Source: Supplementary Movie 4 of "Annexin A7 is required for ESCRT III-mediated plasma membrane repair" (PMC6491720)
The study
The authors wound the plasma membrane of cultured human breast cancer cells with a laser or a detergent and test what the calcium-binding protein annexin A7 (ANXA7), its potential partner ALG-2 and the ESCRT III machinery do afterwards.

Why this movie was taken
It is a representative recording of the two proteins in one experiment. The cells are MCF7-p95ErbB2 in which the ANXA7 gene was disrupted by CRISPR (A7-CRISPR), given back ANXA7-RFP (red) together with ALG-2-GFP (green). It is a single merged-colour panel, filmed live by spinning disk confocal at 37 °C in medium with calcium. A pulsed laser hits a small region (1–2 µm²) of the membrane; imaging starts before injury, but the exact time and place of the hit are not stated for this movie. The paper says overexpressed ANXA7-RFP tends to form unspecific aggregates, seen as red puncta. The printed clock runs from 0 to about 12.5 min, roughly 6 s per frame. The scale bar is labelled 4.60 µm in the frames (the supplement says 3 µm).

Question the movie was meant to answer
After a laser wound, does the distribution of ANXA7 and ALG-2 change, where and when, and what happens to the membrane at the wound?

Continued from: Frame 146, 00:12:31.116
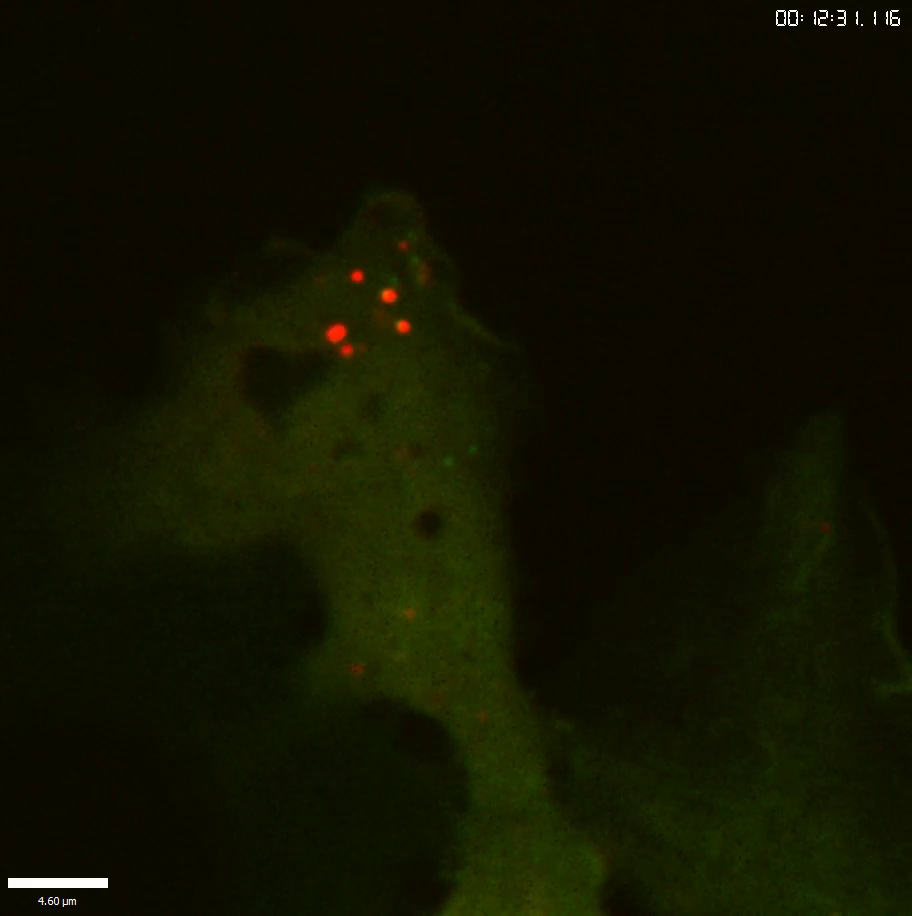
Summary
A membrane hole lets calcium into the cytosol, where it drives ANXA7 onto anionic lipids and changes ALG-2's shape so that it binds partners. In other work, these partners lead to ESCRT-III. Here both proteins start diffuse (0–12 s), apart from ANXA7 aggregates. By 49–55 s, after a recording gap in which the laser probably fired, both gather on largely shared puncta throughout the fan-shaped cell and its neighbour, suggesting a widespread calcium rise. The neighbour releases ALG-2 by 79 s and later spreads a thin lamella. In the fan-shaped cell release sweeps from the stalk (from about 61–73 s) through the neck and lamella until only the tip is loaded. A patch grows there from about 97–127 s, around an ANXA7 punctum that brightened first, with both proteins otherwise rising together. It becomes a cluster of rounded bodies between 241 and 301 s and compacts until about 427 s. ALG-2 leaves abruptly at 439–457 s while ANXA7 drains over minutes, probably because local calcium falls. From about 550 s the remaining bodies separate and wander within the lamella, with no new ALG-2 patch by 751 s.

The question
The movie answers this partly. It clearly shows redistribution: diffuse at 0 s, scattered puncta of both proteins at 55–109 s, then ANXA7 and ALG-2 together in one focal mass near the lamella tip from 127 s, strongest around 230–300 s. The frames at 445 and 481 s show ALG-2 leaving first. That this mass marks the wound is inferred, because no hit or hole is visible. The membrane's fate is less clear. Protein-rich bodies cluster, compact and loosen, but without a membrane or entry dye neither folding nor sealing is proven, and ALG-2 loss need not date the seal: in another human line dye entry is blocked as ANXA7 arrives, before ESCRT-III (PMC13374510). An ANXA7 haze reaches just past the cell edge at about 463–481 s, but no detachment is seen, and by 751 s two bodies remain inside the cell. In a companion recording of the same kind of cell (Movie 5) a loaded mass ends up clear of the cell after about 20 min; this shorter movie shows nothing comparable. It also cannot show whether ALG-2 recruitment needs ANXA7.

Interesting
First, ALG-2 leaves before ANXA7 in both the neighbour's process (73–91 s) and the cluster (439–481 s). Slower unbinding or tighter calcium binding by ANXA7 could explain this. I am confident of the order at these sites, though not of its cause, and some satellites behaved oppositely. Calcium imaging with calcium-binding mutants would test it.

Second, the neighbour responds, blebs at its process base at about 67 s and recovers, although the main patch forms in the other cell. ATP release, a junction or a second injury could each explain it; I am moderately sure it is a calcium response. Apyrase, gap-junction blockers and a calcium indicator would separate these.

Third, a rim at the lamella's far margin curls over between about 301 and 427 s and encloses a pocket roughly 6 µm long that excludes both proteins; it rounds up but persists at 751 s. It could be a macropinosome retrieving membrane after injury, or merely a gap under a ruffle; I am unsure. Fluid-phase dextran, a membrane dye and z-stacks would tell, with unwounded cells as controls.

